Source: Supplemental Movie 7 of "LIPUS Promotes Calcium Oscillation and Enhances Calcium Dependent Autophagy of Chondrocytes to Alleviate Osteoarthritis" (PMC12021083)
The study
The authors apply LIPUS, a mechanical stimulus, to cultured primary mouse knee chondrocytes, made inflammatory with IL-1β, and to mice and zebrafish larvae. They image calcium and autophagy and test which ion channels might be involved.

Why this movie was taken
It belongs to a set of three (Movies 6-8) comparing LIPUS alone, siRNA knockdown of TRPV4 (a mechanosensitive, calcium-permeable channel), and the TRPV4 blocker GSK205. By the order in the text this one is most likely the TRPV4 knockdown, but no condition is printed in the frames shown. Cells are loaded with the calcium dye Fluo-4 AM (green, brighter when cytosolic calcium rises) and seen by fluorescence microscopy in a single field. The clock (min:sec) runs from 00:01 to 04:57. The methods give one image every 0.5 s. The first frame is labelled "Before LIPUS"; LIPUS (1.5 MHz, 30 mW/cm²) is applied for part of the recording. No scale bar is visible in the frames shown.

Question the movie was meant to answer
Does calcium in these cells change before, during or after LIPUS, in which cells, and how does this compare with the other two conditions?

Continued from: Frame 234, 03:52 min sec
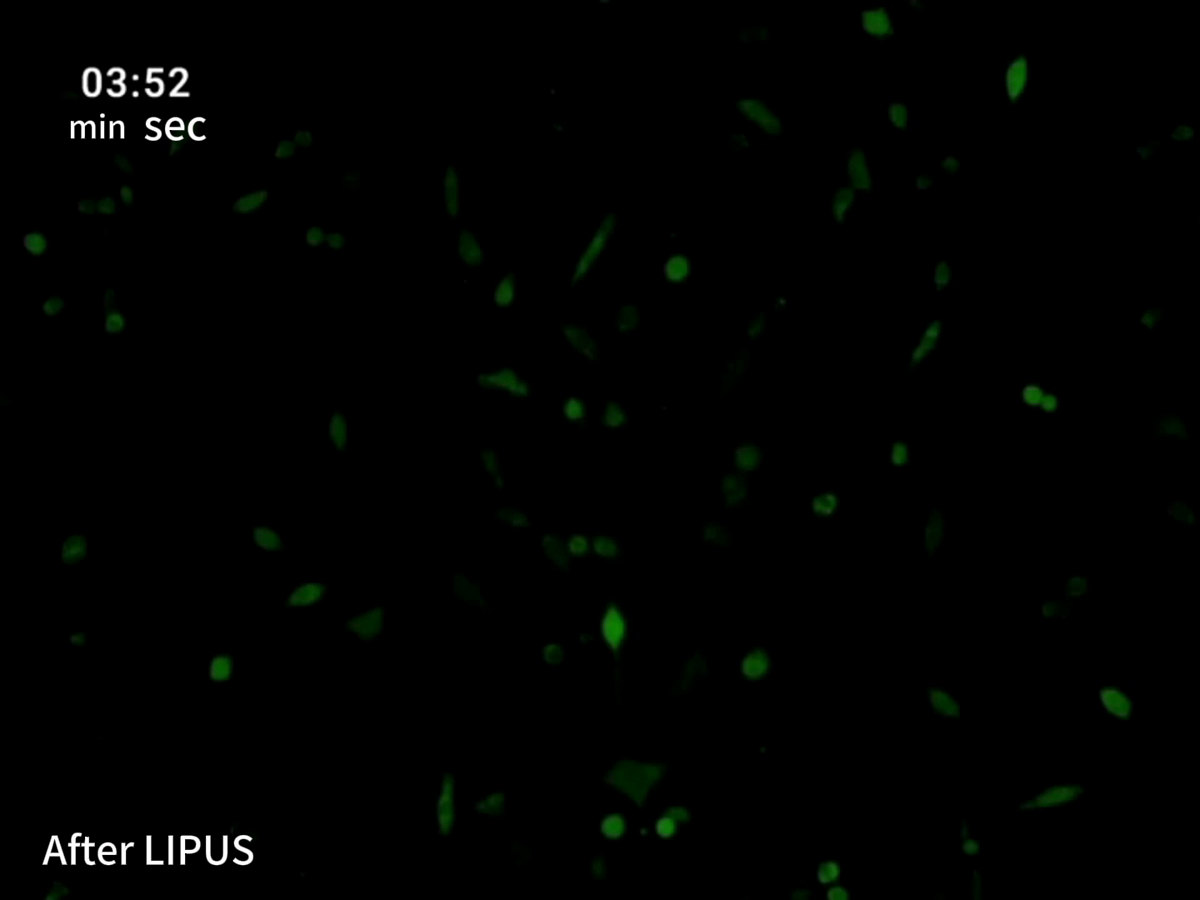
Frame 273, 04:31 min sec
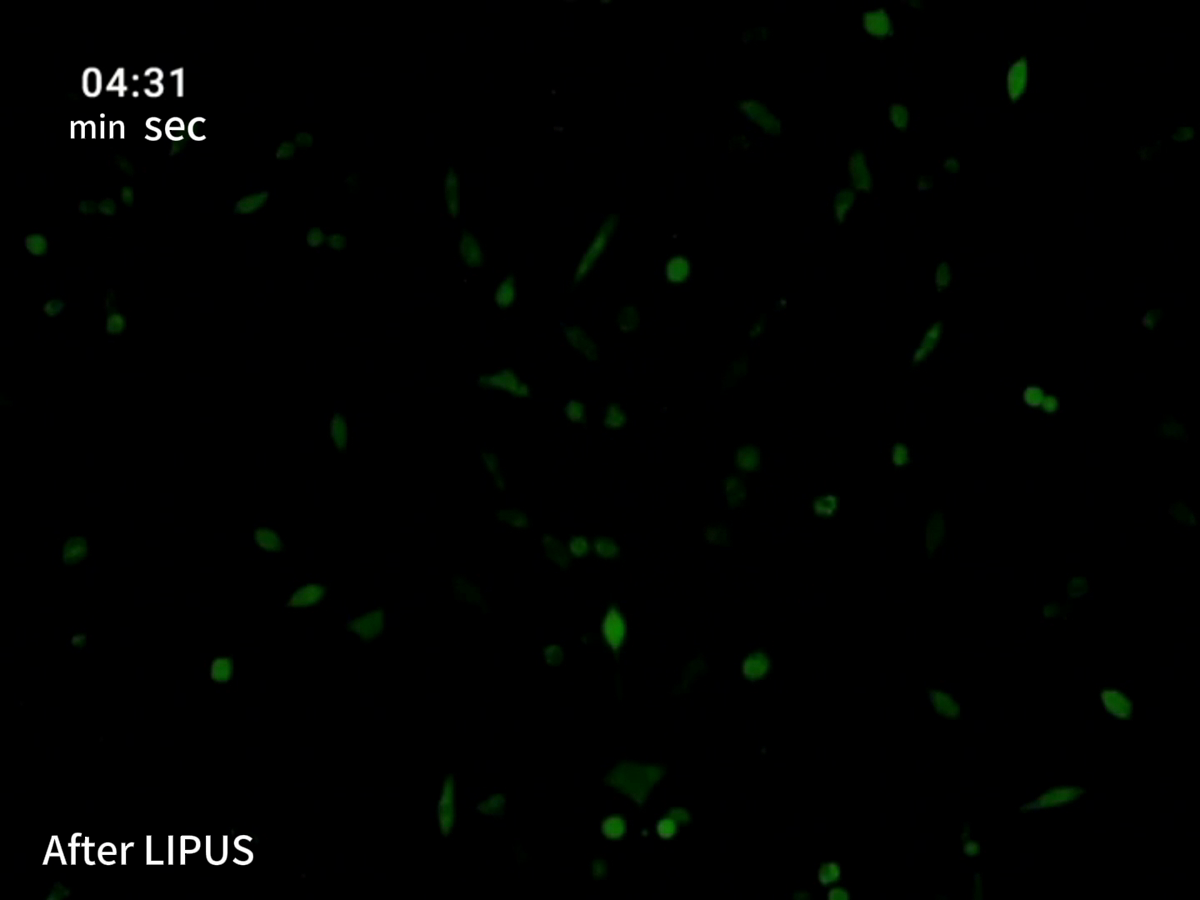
The chondrocytes remain quiet about three minutes after LIPUS ended: no cell fires a new clear transient. The main change is recovery. The rounded cell near the middle, still almost twice its resting signal at 03:52, falls to about 1.4 times by 04:11 and about 1.2 times by 04:26, while its neighbour does not change. This slow, smooth fall over tens of seconds fits pumps returning calcium to the ER and out of the cell. No third large rise follows its two peaks, so a lasting, regular oscillation is not established.

The bright spindle's body also turns down, from about 60% to 40% above its start, so its long, slow calcium rise is being cleared too. Its process stays faint. The loss in the process fits either calcium clearance or thinning, and the dye cannot separate them.

One small, dim cell is the opposite case: it has brightened gradually since about the start of LIPUS, without a peak, and is now about twice its starting signal. That is too slow and steady for a transient; a calcium leak, rounding or a focus change could all produce it.

A delayed response shared across the population now looks unlikely within this recording. That fits reduced TRPV4, but does not show that TRPV4 is responsible.

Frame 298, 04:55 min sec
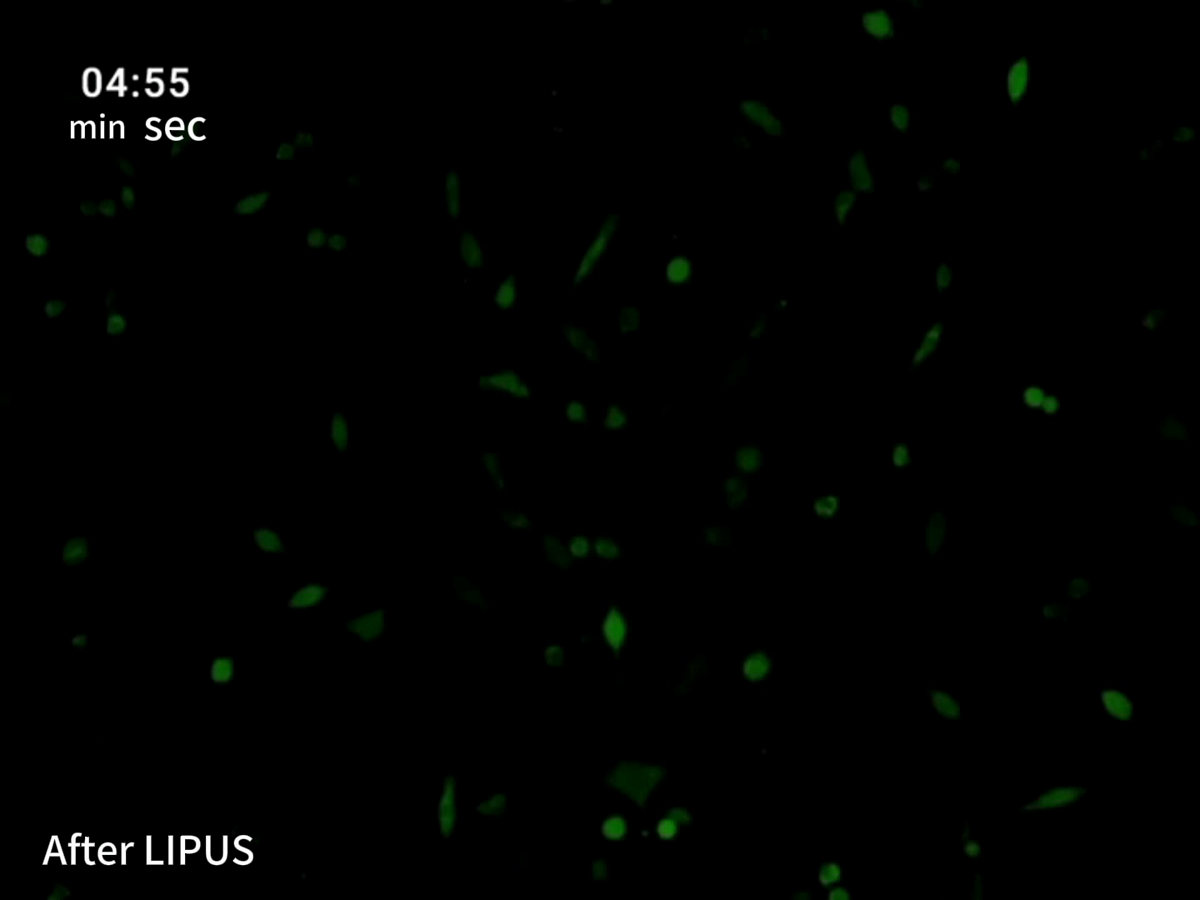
Most chondrocytes end the recording at resting calcium, about 3 min 25 s after LIPUS stopped. No rounded, spindle-shaped or paired cell fires, and the cells that made transients stay settled, so their pumps appear to have restored and held low cytosolic calcium. The bright spindle is still recovering: its body falls from about 40% to 25% above its start, and the last trace of its process fades with it. A joint fall fits calcium clearance, though thinning, bleaching or focus may add to it in the process. The small, dim cell keeps brightening slowly.

Bleaching has become substantial. Since the start, the typical cell has lost about 30% of its signal and the faintest more than half, while the brighter cells have lost about 15%. The steep loss in faint cells is probably exaggerated by the dark cut-off of the video.

Over the whole movie, the cells gave no visible shared response during about a minute of ultrasound. Afterwards four cells made clear transients and two rose more slowly, with no visible spread. The cells still hold their dye and shape, so damage does not explain the silence. If this is the knockdown, it fits TRPV4 being needed for ultrasound-evoked entry, with other release or entry routes intact. But in the companion movie that is probably LIPUS alone, more cells fire even before ultrasound, so the difference cannot be credited to LIPUS alone.

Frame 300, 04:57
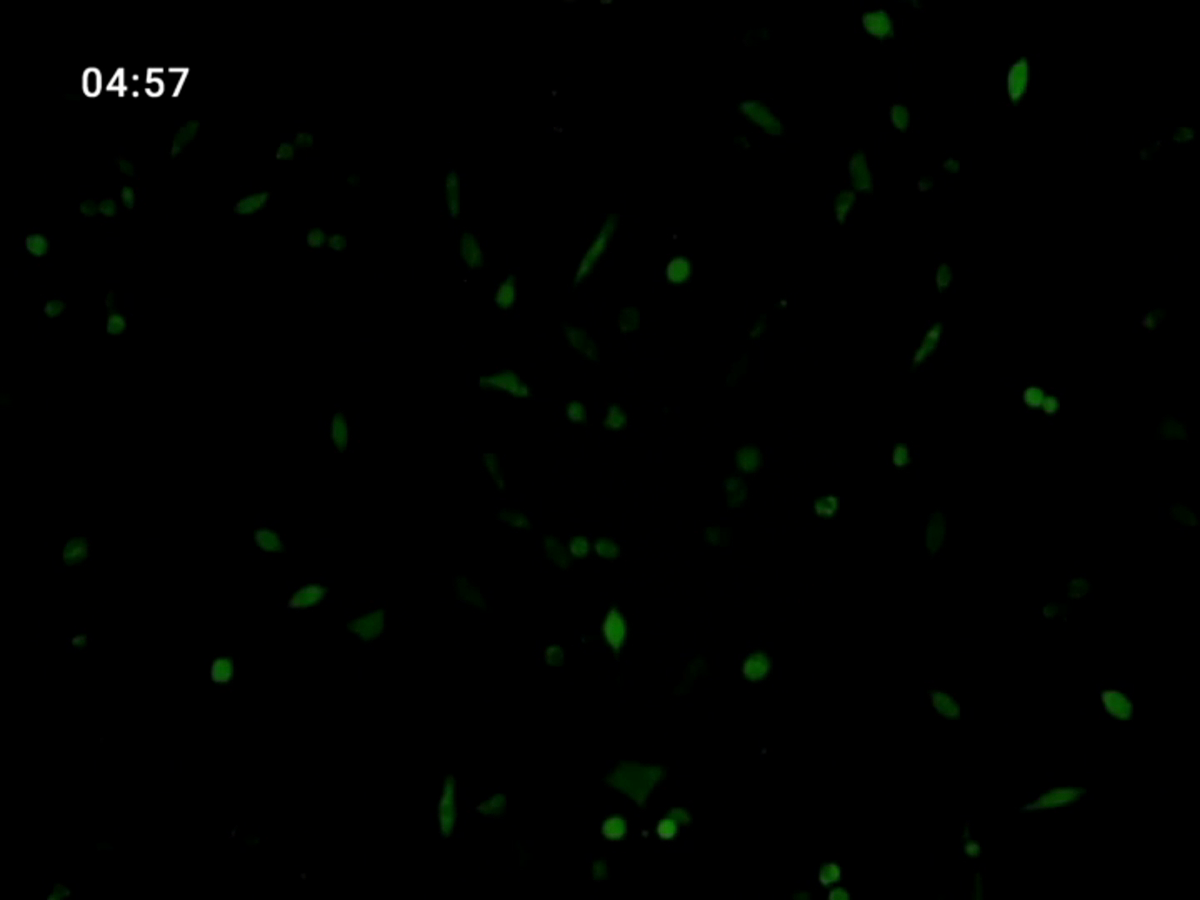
Most chondrocytes stay at resting calcium in these last two seconds. No rounded, spindle-shaped or paired cell brightens or dims beyond flicker, and the cells that made transients remain settled. The spindle-shaped cell that appears near the clock was mostly hidden under the caption until the text was removed. Only its exposed tip could be followed, without a clear transient, so the calcium history of its body is unknown.

The conclusion is unchanged: ultrasound produced no visible shared response, and only a few cells raised their calcium afterwards, separately. Those transients show that some calcium release or entry still works, but not whether it comes from ER stores or from channels other than TRPV4. Calcium-free medium or an IP3 receptor blocker could separate these sources. To show what TRPV4 contributes, the condition with intact TRPV4 would need a quiet baseline of its own before ultrasound.

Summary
Chondrocytes keep cytosolic calcium low with pumps in the plasma membrane and ER. Mechanosensitive channels such as TRPV4 can let calcium in, and IP3 receptors can release more from the ER. Here nearly all cells stayed near their own baseline before LIPUS (00:01 to 00:29), throughout the minute of stimulation, and across its end (about 01:29). Steady brightness differences between cells probably reflect dye load, thickness or resting calcium.

Transients appeared only afterwards, in isolated cells. A rounded cell at the edge of the field crept up from about 01:44, peaked at 2.6 times rest at 02:07 and again, lower, at 02:39. A spindle rose at 02:03, peaked at 2.9 times and recovered by 02:31. A dim spindle peaked at 02:41. A central rounded cell jumped at 02:52-02:57 to 2.9 times, fired again at 03:38 almost as strongly, and settled by about 04:26. Two cells rose more slowly: the body of a bright spindle with a long process (about 65% by 03:40, still raised at the end) and an elongated cell (peak near 03:35). No signal visibly spread to neighbours. Bleaching was substantial, about 30% in the typical cell. Cells kept their shapes and mostly their dye, so gross membrane damage is unlikely.

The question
Within this field, calcium showed no shared change before, during or after LIPUS: of 66 measurable cells, none rose more than 15% during stimulation. One very dim cell, outside that count, brightened slowly from about LIPUS onset to the end, with no break when LIPUS stopped. The 01:15 frame, late in stimulation, closely matches the baseline; the 02:32 and 03:39 frames catch the later activity. Small rises could be hidden by bleaching.

The companion movies give a partial comparison, with conditions inferred only from order. Counting rises of at least 20% of starting signal, the probable LIPUS-alone movie has about 19 of 80 cells firing, this one about 5 of 66, and the probable GSK205 movie 1 of 81. That ordering fits TRPV4 supporting calcium activity. But many cells in the first movie were already rising before LIPUS, with no shared step at switch-on, so the difference is not shown to be caused by ultrasound. Different cultures, dye loading or handling could explain it.

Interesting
1. All six transients or slow rises began after LIPUS, five of them within about 75 s. This could be a delayed effect, such as released ATP, or chance: at a constant firing rate, all six would fall after LIPUS about one time in eight. I am undecided. The probable GSK205 movie's one event also followed LIPUS. Longer baselines, sham stimulation and apyrase, which degrades ATP, would test it.

2. The bright spindle's process brightened sharply near 03:00 and faded after 03:26, while its body rose from 02:08 to 03:40. The slow body rise favours a real calcium change; the different timing could be local clearance, or a process that thinned, retracted or left focus. I am moderately confident of the body rise and unsure of the process. A calcium-insensitive dye imaged alongside Fluo-4, or a ratiometric indicator, would separate these.

3. A few rounded cells, such as the one with a dark interior at 01:15, show ring-like or patchy signal that lasts to the end. Vacuoles, dye trapped in organelles or early cell death could explain it. I am moderately sure of the pattern, not its cause. Organelle, LC3 and annexin V markers with confocal imaging would help.

